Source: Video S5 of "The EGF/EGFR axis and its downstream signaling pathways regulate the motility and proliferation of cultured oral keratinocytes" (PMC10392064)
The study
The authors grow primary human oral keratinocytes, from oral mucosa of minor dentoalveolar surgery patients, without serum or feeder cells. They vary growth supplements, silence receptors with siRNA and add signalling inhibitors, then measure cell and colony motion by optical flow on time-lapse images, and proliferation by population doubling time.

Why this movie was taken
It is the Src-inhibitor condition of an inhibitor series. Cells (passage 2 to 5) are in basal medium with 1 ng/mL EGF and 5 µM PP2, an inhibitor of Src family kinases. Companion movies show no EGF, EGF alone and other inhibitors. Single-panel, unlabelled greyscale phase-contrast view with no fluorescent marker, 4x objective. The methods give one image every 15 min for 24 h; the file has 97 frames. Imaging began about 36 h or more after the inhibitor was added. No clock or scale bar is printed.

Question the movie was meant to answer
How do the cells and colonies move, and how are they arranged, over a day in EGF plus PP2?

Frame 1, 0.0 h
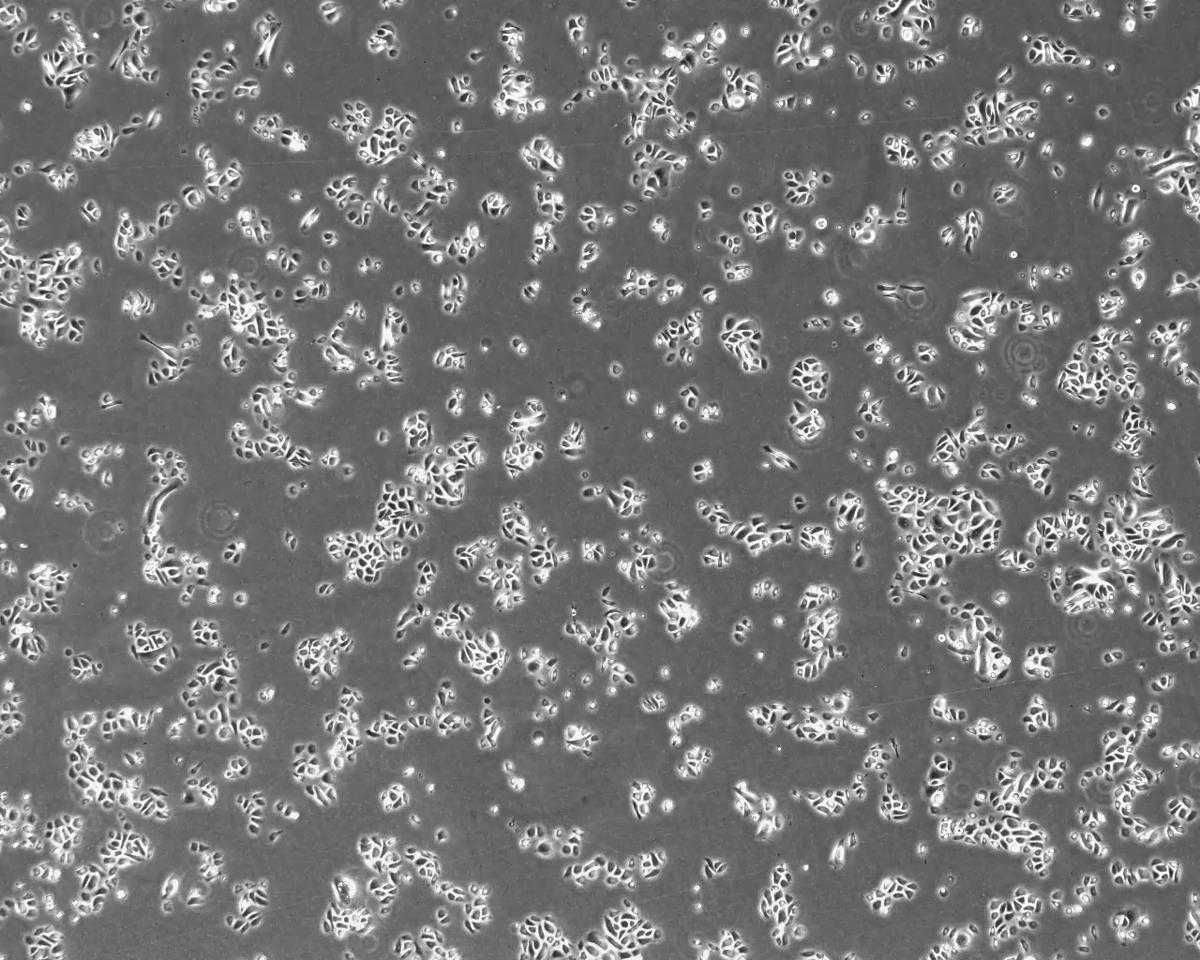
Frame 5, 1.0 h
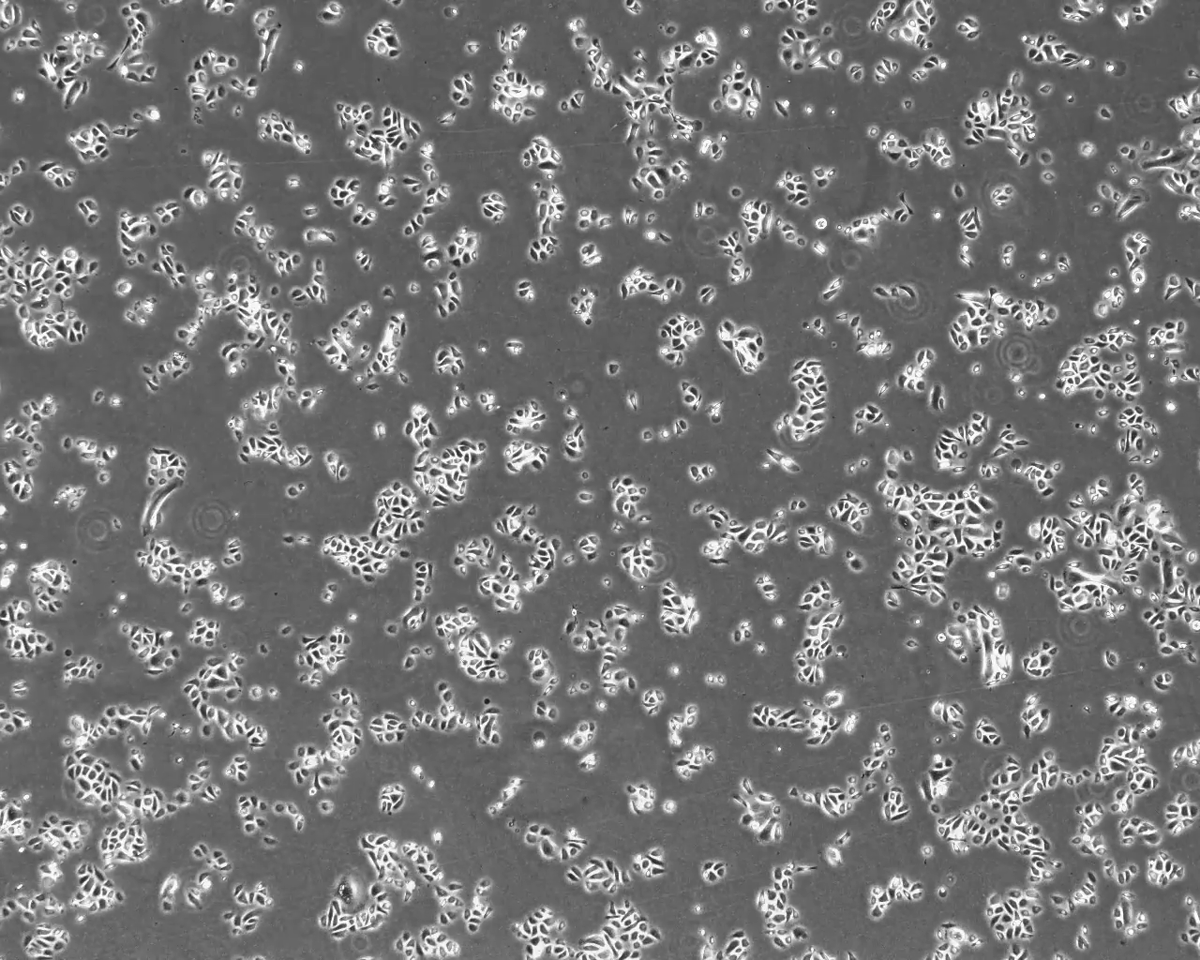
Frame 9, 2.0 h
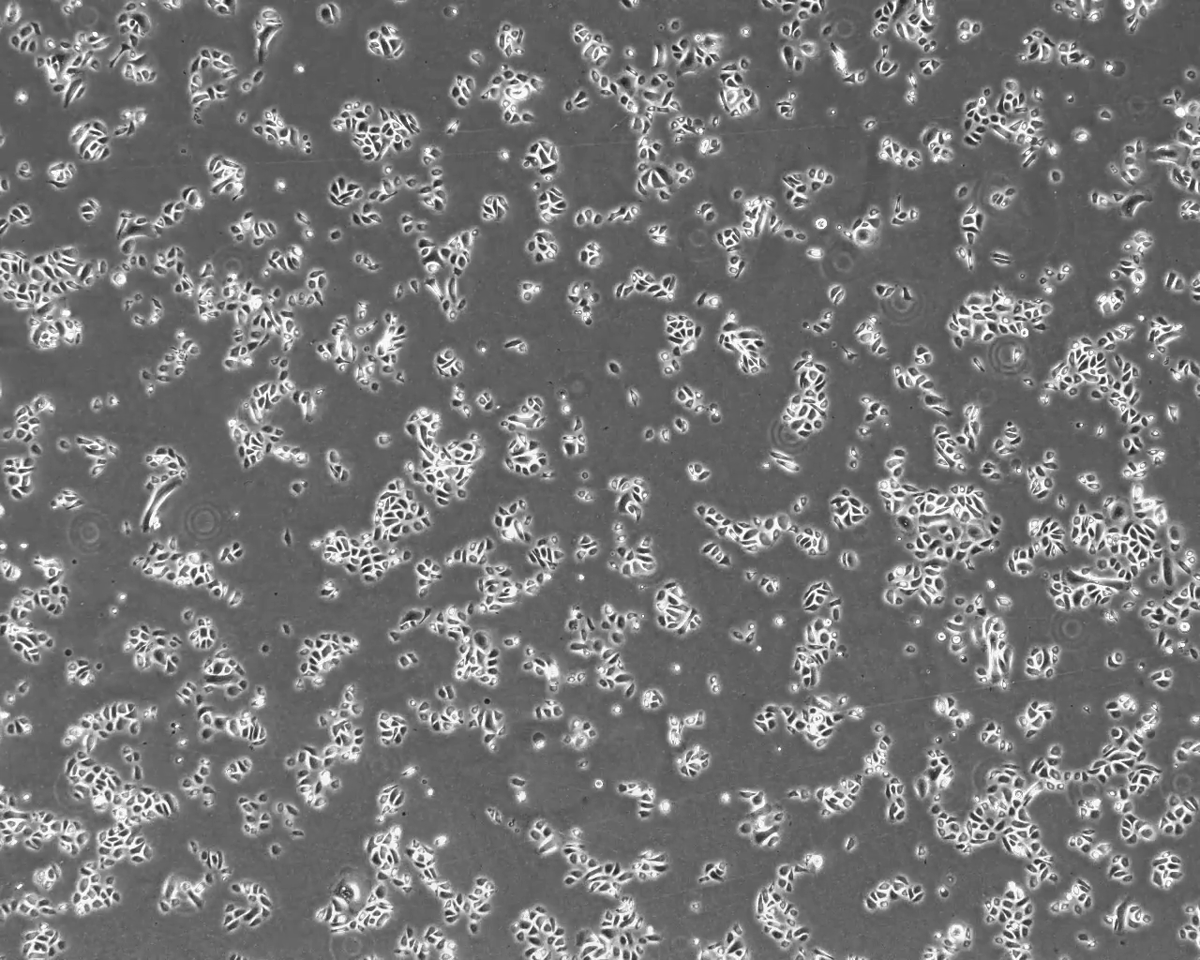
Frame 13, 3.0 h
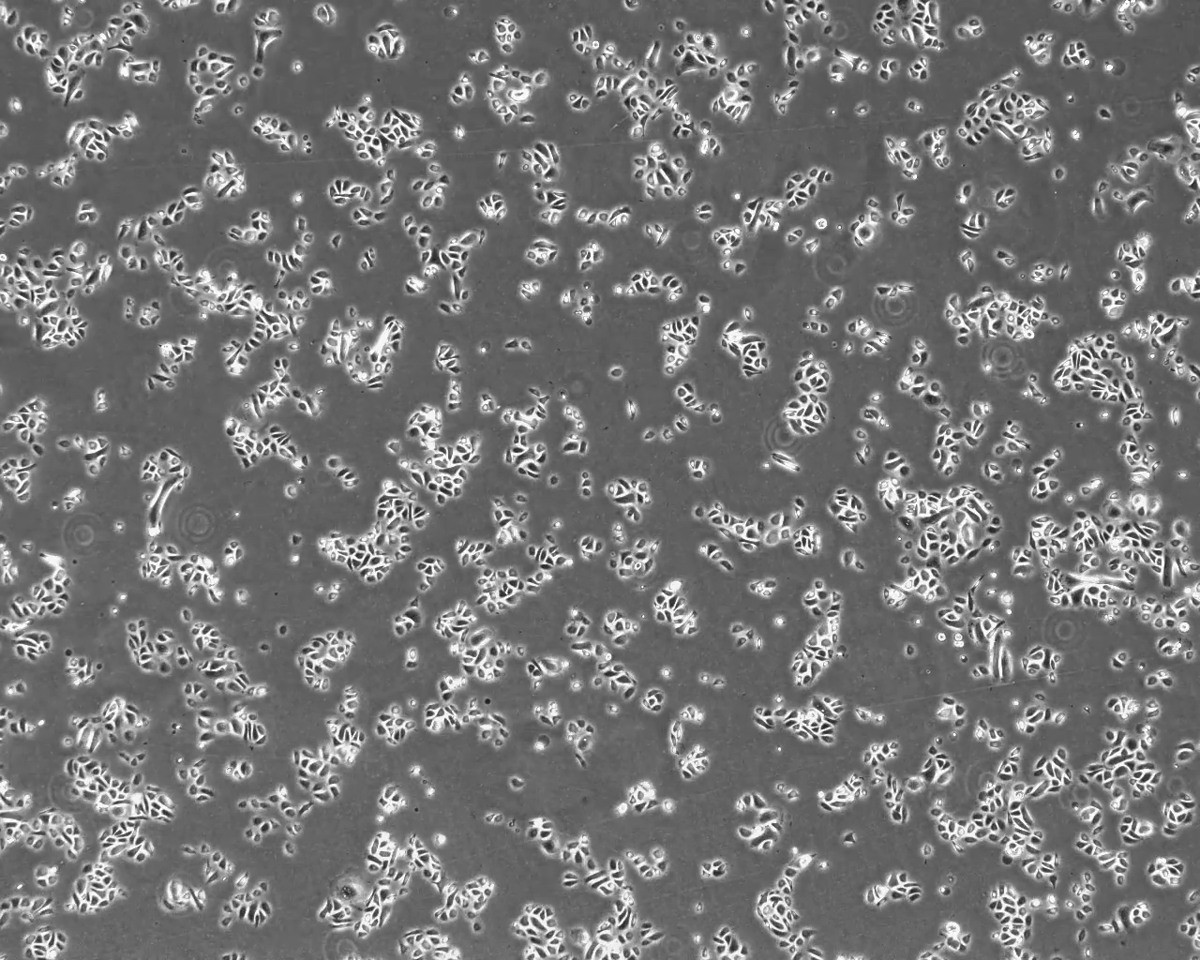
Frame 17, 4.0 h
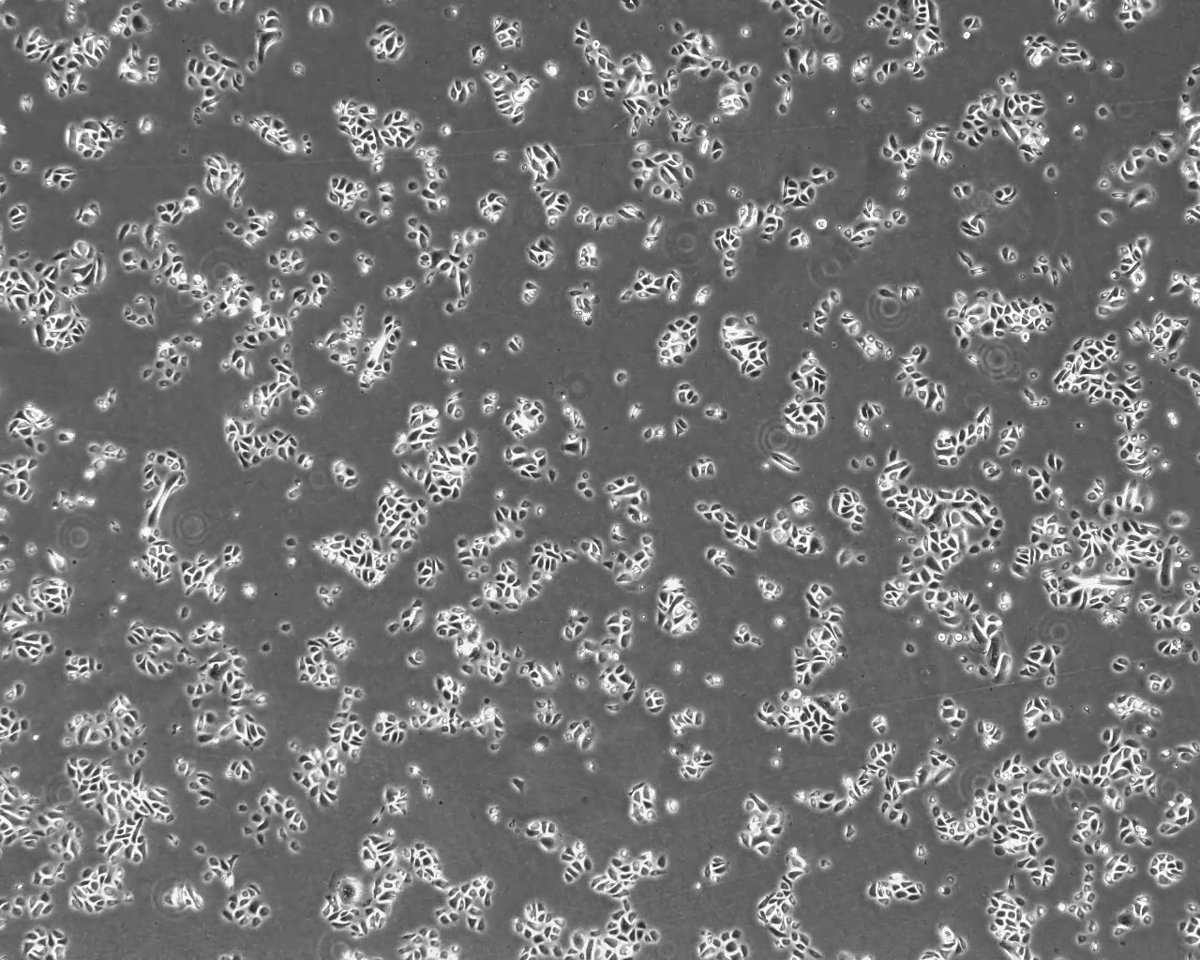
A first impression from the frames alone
Cell steps halve by about 13 h and then plateau, although the inhibitor had been present for at least 36 h. The notes record steps about a quarter shorter by 8.8 h, two fifths shorter by 13.5 h and about half from then to 24 h. A drug at steady state should give a steady pace, so something changed during imaging. The slowing appears in sparse patches too, so crowding alone is a poor explanation. Guesses: cells consume the low EGF dose (1 ng/mL) by receptor uptake, secreted matrix strengthens adhesion, a feed or medium change before imaging gave a transient burst, or light and temperature affect the cells. A decline that stops at a floor suggests two motility components, one that decays and one that persists.

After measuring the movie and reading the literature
Src-inhibited mouth cells slow through imaging
In one filmed field, human mouth-lining cells given EGF and a Src blocker slowed by a quarter to a half over about 12 hours and then almost levelled off, in sparse and crowded patches alike; the paper already plots and states the decline.

Oral keratinocytes in EGF plus the Src-family inhibitor PP2 do slow during filming, in the one field available. What caused it cannot be tested from these movies: there is no EGF or phospho-protein time course, no replenishment and one field per condition.

After a small rise in the first hour, mean displacement per 15 min drops from about 2.1 to 1.0 pixel by 13 h, then creeps to 0.88. This is a slow tail rather than a true plateau. The field does not drift and frames are not repeated; noise-only and imposed-shift controls read correctly. Cell-blob, island and long-track measures agree in direction with smaller falls of 22-43%; 176 of 255 long tracks slowed and 79 did not. Path straightness is unchanged. The paper's average falls about 20%, so 'halving' depends on field and method.

The first reader was right that crowding is a poor explanation here: coverage rises only from 0.48 to 0.58, and 4 of 4 density classes slow by about half.

In sparse patches of the companion movies, speed falls 50% with the PI3K inhibitor LY294002, against 46% with PP2, 22% with the MEK inhibitor U0126 and 8% with EGF alone; it does not fall without EGF or with the receptor blocked. A general effect of light or handling is thus unlikely. With EGF alone the slowing is strongest in crowded regions, echoing earlier work in which oral keratinocyte speed declined during filming only from high confluency.

Several results cut against a sharp contrast. Small islands slow almost as much with U0126 (29%) as with PP2 (32%). Whole-field EGF-alone speed also falls by 31% or more, and the published averages for EGF alone and PP2 fall by a similar proportion. EGF-alone cells are fast and poorly matched, so their sparse estimate is the weakest.

EGF consumption is weakened but not excluded, since falling EGF might matter only when Src or PI3K is limiting. I slightly prefer a slow change in inhibited cells (about 40% against 35%). Raised E-cadherin fits PP2 but not LY294002. 'Two motility components' are not shown; one smooth decay to a low level fits.

The decline is not new: the paper states it and plots it in Fig 5A, with similar falls for EGF and LY294002, without giving a cause. Only the density-matched comparison is left, as a modest lead. Repeating it on all fields, and replenishing EGF or inhibitor at 13 h, would settle it.

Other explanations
1. Falling EGF (1 ng/mL consumed) or receptor down-regulation, about 35%. For: all EGF-containing curves without an EGFR blocker fall in Figs 3A, 4A, 5A and S1-S3, while no-EGF is flat. Against: sparse cells in EGF alone barely slow (-8%; -15% at 0.4-0.6 coverage). Survives if EGF stays near-saturating unless Src or PI3K is limiting. Untested.
2. Crowding, about 5% as main cause of the PP2 slowing: 4 of 4 density classes fall. It explains part of the EGF-alone slowing: at >0.7 coverage 4.35 to 2.69 px, but 0.5-0.7 coverage also falls 21%.
3. Handling, light or temperature, about 5%: no-EGF and PD168393 movies speed up; condition-specific light sensitivity untested.
4. Medium-change burst, about 5%: inhibitor added >=36 h earlier; no later feed described in the passages read.
5. Tracking artefact, <3%: block, blob and island methods agree in direction.
6. Field or donor sampling: unlikely for the PP2 direction (N=10 curve falls too), but quite possible for the contrast between conditions, which rests on one field each.

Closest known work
PMC10392064 (source, opened): same condition and decline, in text and Fig 5A. Left as new: only the density-matched comparison between conditions.
PMC8128884 (nearest other paper, opened in passages): oral keratinocyte optical-flow speed declines over 4 h when filming starts at 70-90% confluency but not at 30-50%. Same cell type and readout; no inhibitor, and the PP2 slowing here occurs in sparse patches too.
PMC6904747 (opened in passages): keratinocyte colony motion with inhibitors added 1 h before imaging of at most 180 min; no day-long course.
PMC2001344 (abstract only): EGF is internalised and degraded and its receptor down-regulated after binding; supports rival 1, no motility.

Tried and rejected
Raw frame difference as a speed proxy: it rises after mid-movie with coverage and contrast. Whole-field EGF-alone speed: mean 7.39 to 5.13 px (-31%) and good-match median 5.36 to 2.18 px (-59%), which looks like PP2's fall; it mixes in growing crowding and poor matching (good fraction 0.59 to 0.35), so density-matched medians were used. Those have limits: EGF-alone late sparse sample is 229 patches, and only 205 of 524 small islands linked, so fast cells may be missed or mis-matched. In the lowest coverage class (<0.4) no-EGF is flat (3.39 to 3.48, n=107 late), so its 'rise' is not uniform. A wider-search run returned nothing. No pixel size, so no um/h conversion. Five literature searches on EGF depletion, Src inhibition and density slowing found no closer paper.

